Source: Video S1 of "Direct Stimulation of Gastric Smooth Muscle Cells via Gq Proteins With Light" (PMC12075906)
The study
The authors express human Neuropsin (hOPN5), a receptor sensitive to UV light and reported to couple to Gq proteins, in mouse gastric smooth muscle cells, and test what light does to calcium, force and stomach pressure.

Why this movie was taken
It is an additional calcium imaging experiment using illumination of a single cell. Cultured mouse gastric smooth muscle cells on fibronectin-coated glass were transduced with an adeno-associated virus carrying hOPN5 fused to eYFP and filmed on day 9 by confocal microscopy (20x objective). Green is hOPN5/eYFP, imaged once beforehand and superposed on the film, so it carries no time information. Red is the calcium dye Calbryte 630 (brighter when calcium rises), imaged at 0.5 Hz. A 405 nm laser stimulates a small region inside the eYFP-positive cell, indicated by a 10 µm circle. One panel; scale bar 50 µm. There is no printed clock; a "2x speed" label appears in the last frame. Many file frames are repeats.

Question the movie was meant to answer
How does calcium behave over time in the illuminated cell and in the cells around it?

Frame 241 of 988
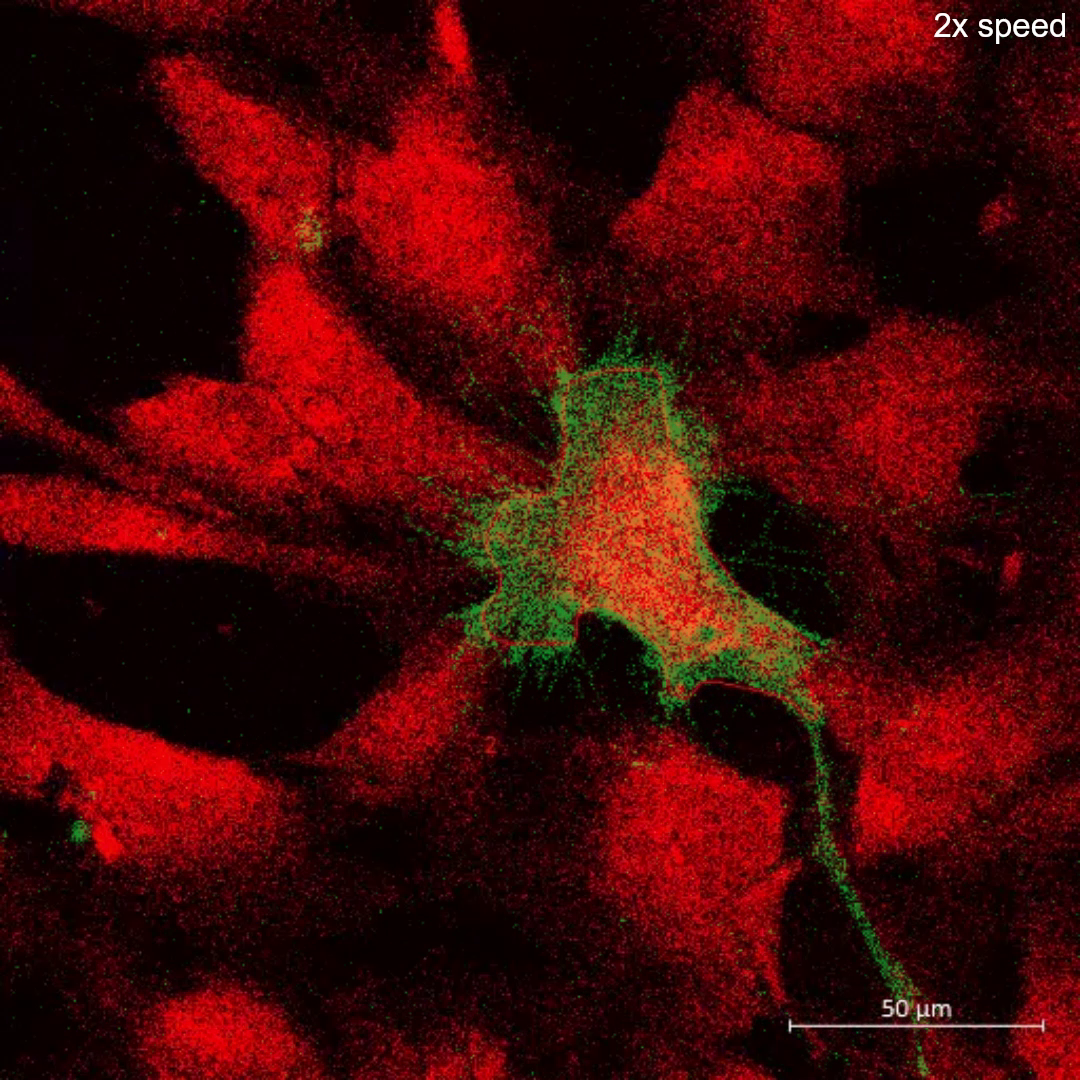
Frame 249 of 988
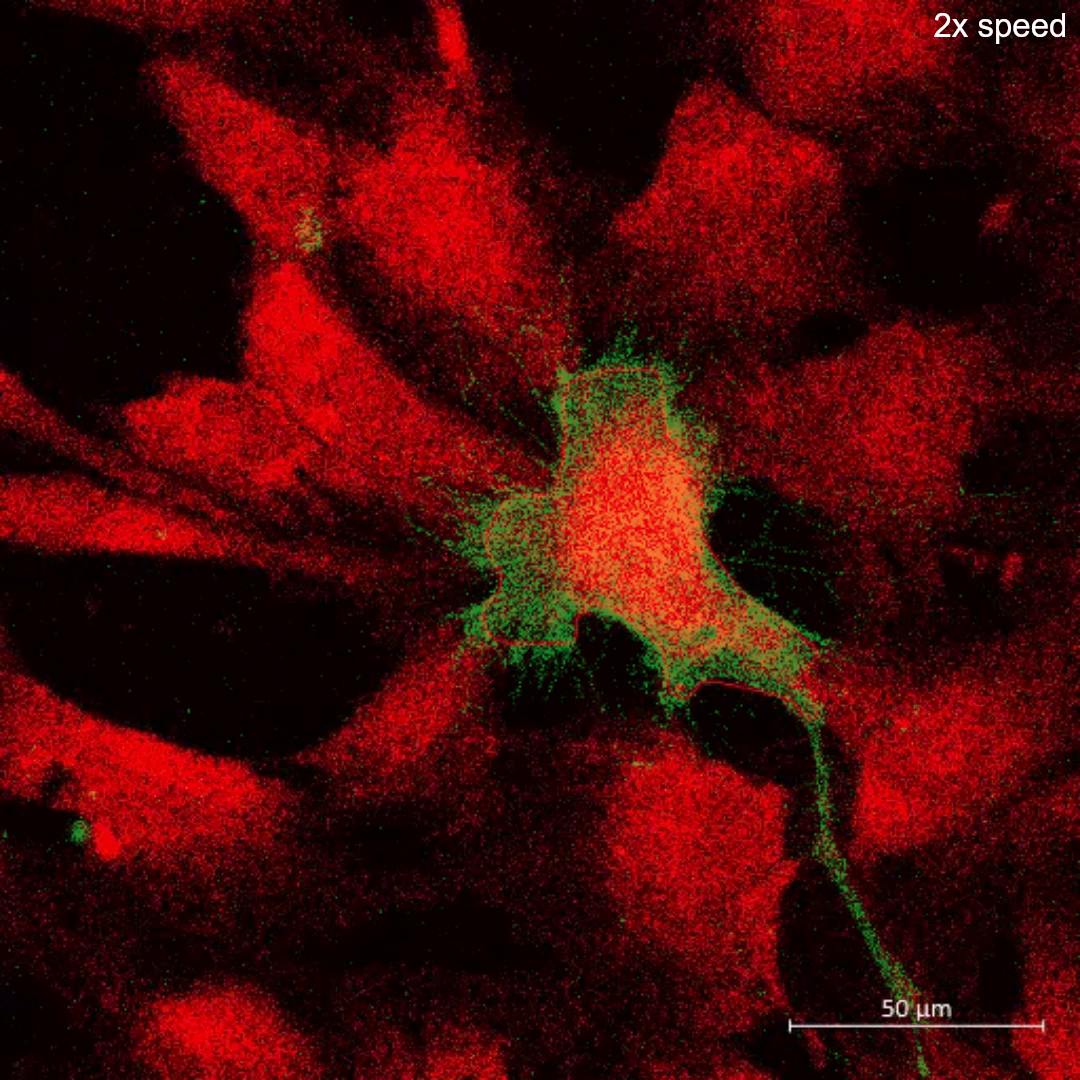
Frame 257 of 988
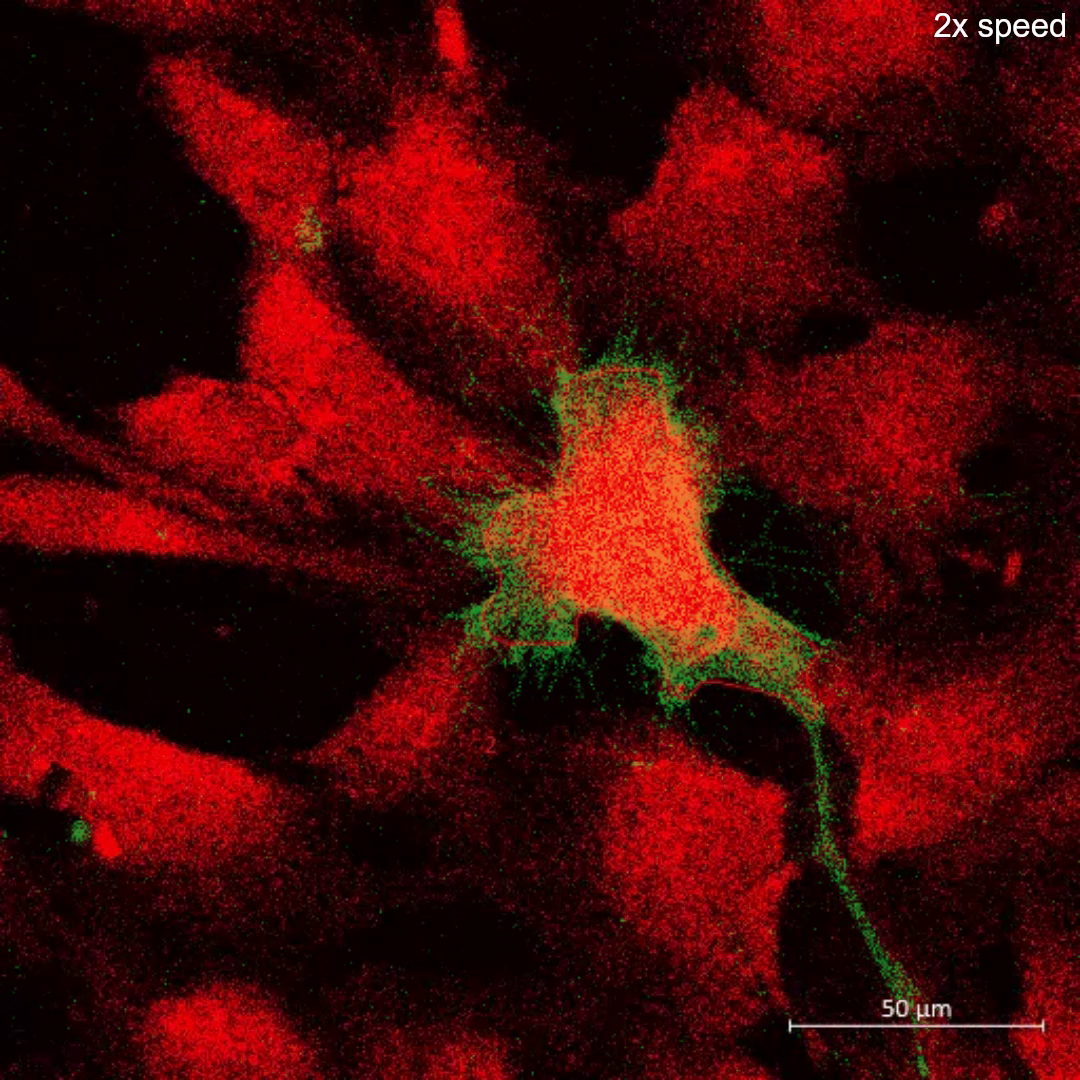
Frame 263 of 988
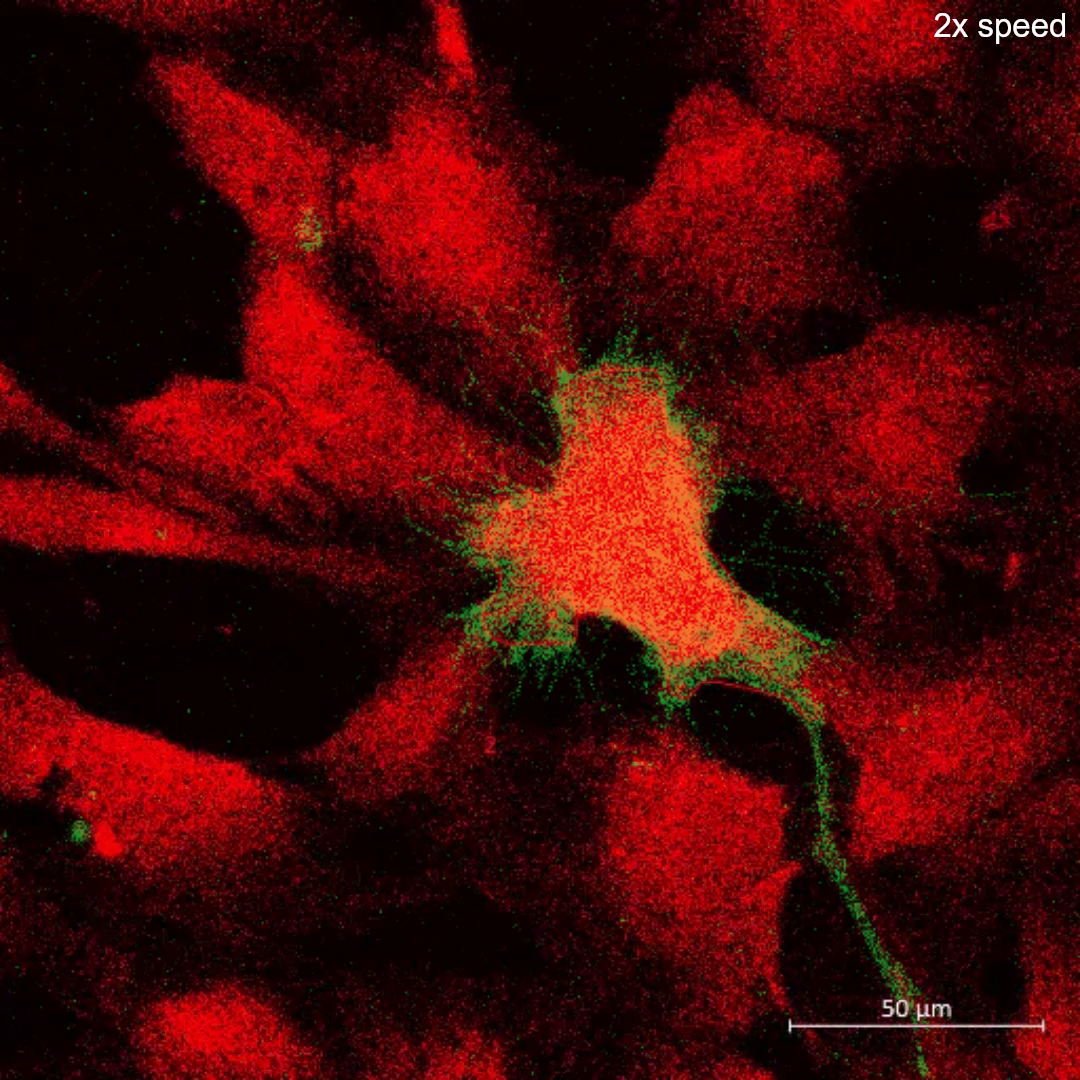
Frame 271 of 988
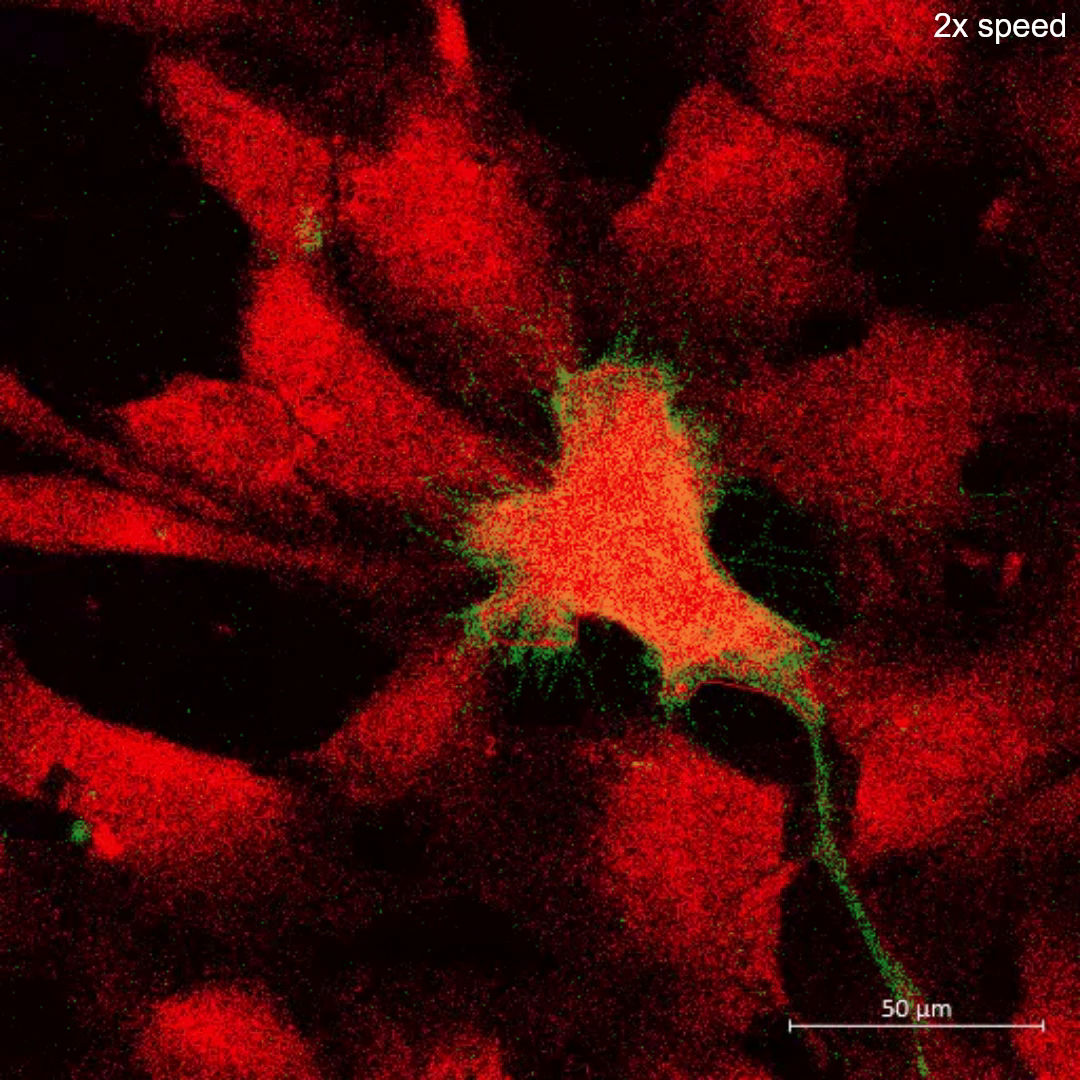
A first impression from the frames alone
Calcium advances as an ordered front that does not clearly slow, after the spot has gone. Seen: the rise starts around the spot, then reaches the lower body, the upper left edge, the arm and the tail base in order over successive images, with resting cytosol ahead of it. The notes estimate 3-7 µm/s if images are 2 s apart. Known: plain diffusion from a brief source slows and blurs with distance, whereas IP3-primed release can regenerate. Inference: a slow regenerative wave is plausible. Display saturation can sharpen an edge, and scattered 405 nm light could produce a graded delay that looks like travel.

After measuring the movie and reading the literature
Calcium front crosses one cell, slowing outward
In one stomach muscle cell lit at one small spot, calcium rose there first and then spread through the cell body over about five images (about ten seconds at the stated rate), slowing in most directions and fading in the long tail, while the sampled neighbouring regions stayed quiet.

What is untested comes first. This is one cell stimulated once, with no blocker, no second spot position and no unlit hOPN5 cell in view. The movie can show how calcium spreads, not what carries it.

The spread itself is real. The violet disc covers two images and is gone by file frame 241. In that image calcium is up only within about 25 um, mostly to the right and lower right of the spot. Over the next four to five images the rise fills the body, left lobe and arm in order, with distal cytosol at baseline until the front arrives. All eight neighbour boxes, seven of them separate, stay flat. The front covers roughly 10 um per image, about 5 um/s if the stated 0.5 Hz holds; the "2x speed" label may not agree with that.

The claim that it does not slow does not hold. From the spot, speed falls from 11.2 to 7.0 um per image in the arm and from 11.6 to 7.4 downward. Because the first rise is off-centre, I repeated the test from three shifted origins: slowing remains in these two directions and is unclear on the left. Arrival grows as distance to the power 1.0-1.6 at half rise, and 1.5-2.2 for the pooled cell with a fixed threshold, where squared distance fits better than a line. My earlier pooled fits looked straight, so this measure depends on the threshold and binning chosen. Rises lengthen to 1.5-1.8 images at the margins, and the signal fades to noise 80-90 um down the dim, thin tail. Display saturation may exaggerate the slowing in the arm.

Passive calcium diffusion is unlikely, since simulated plateaus fell and rises broadened far more. A simulated regenerative wave gave about the right speed but did not slow. IP3 made at the spot, diffusing and tripping local release, can give similar speeds, straight or curved plots, and fading, though only with some settings. Scattered 405 nm light remains possible, because neighbours lack the receptor.

The paper uses the movie only for the quiet neighbours. Fig 8, Fig 7 and the graphical abstract show no spatial measurement. Slowing IP3-receptor fronts in cultured smooth muscle are known, and earlier waves are quoted at 2-30 um/s. What is left is a single example started by a local Gq opsin. Fast unsaturated scans, a moved spot, an unlit hOPN5 cell in view and IP3-receptor block would decide between the readings.

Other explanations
1. Diffusing IP3 with threshold release (about 0.4). For: slowing and fading. Simulated sustained source, D = 80 um2/s: 11.4 um/image, exponent 1.0, widths 0.66-1.0; lower threshold 17.2 um/image, exponent 1.5. Against: only some settings work; brief D = 80 with a low threshold gave 15.4 um/image, exponent 1.7, and with a high threshold failed to reach far bins; D = 10 was too slow. Its rises are also sharper than the far-edge data. A straight arrival plot therefore does not prove regeneration, nor a curved one exclude it.
2. Regenerative wave (about 0.3): see best explanation.
3. Scattered or out-of-focus 405 nm light with graded delay (about 0.15). For: roughly isotropic, slowing outward, and the lab calls hOPN5 highly light sensitive. Against: continuous order with large edge plateaus and an off-centre start. Neighbours cannot test it, lacking the receptor. Not excluded.
4. Passive calcium diffusion (about 0.05). For: some exponents near 2. Against: simulated plateaus fall about fourfold by 47 um and widths reach 2.5-3.2 images for a brief source. Clipping hides any overshoot near the spot.
5. Display or scan artefact (<0.05): order survives in dim pixels; row-scan correction changes speed by about 4 %.
CLOCK: '2x speed' and 0.5 Hz may disagree; playback rate cannot be read from the PNG files. At an assumed 30 fps, 2x would mean about 2 Hz and about 20 um/s.

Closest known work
Nearest opened: PMC3567057 (passages). Cultured vascular smooth muscle, endothelin, store-depletion waves blocked by an IP3-receptor inhibitor, speed falling with distance from about 0.7 um/s; it quotes 2-30 um/s for earlier smooth-muscle calcium waves. Same: an outward front in a cultured smooth muscle cell that slows. Differs: bath agonist, store sensor, calcium-free bath. Left as new: start from a 10 um patch of a Gq-coupled opsin in one gastric cell.
PMC8975936 (passages): same lab's hOPN5 paper; Gq, IP3 and whole-cell calcium; no subcellular front in passages read.
PMC6376006 (passages): melanopsin-based Gq tool in neurons; puffs and waves often from dendrites to soma.
PMC11974792 (passages): two-photon melanopsin in single HEK cells, no neighbour response; no within-cell front in passages read.
PMC3947531 (McCarron 2010): could not be opened; known from title and citation only.

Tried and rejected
Constant-speed reading from one pooled fit: rejected after sector and origin tests. Slowing as a pure off-centre-origin artefact: rejected for arm and down, not for left. Slowing as pure saturation: not supported on the left (dim pixels slow), open for the arm at T50 and untestable for down. A check left-sector bootstrap spoiled by an empty 40-45 um bin (negative speeds); redone in checks. In a check the left fixed-threshold fit from (490,640) is unstable (near speed 2.5-15.8) and not used. Tail arrival times too noisy for a speed. Simulations are simple 2-D models with hand-picked constants; they rank ideas only.

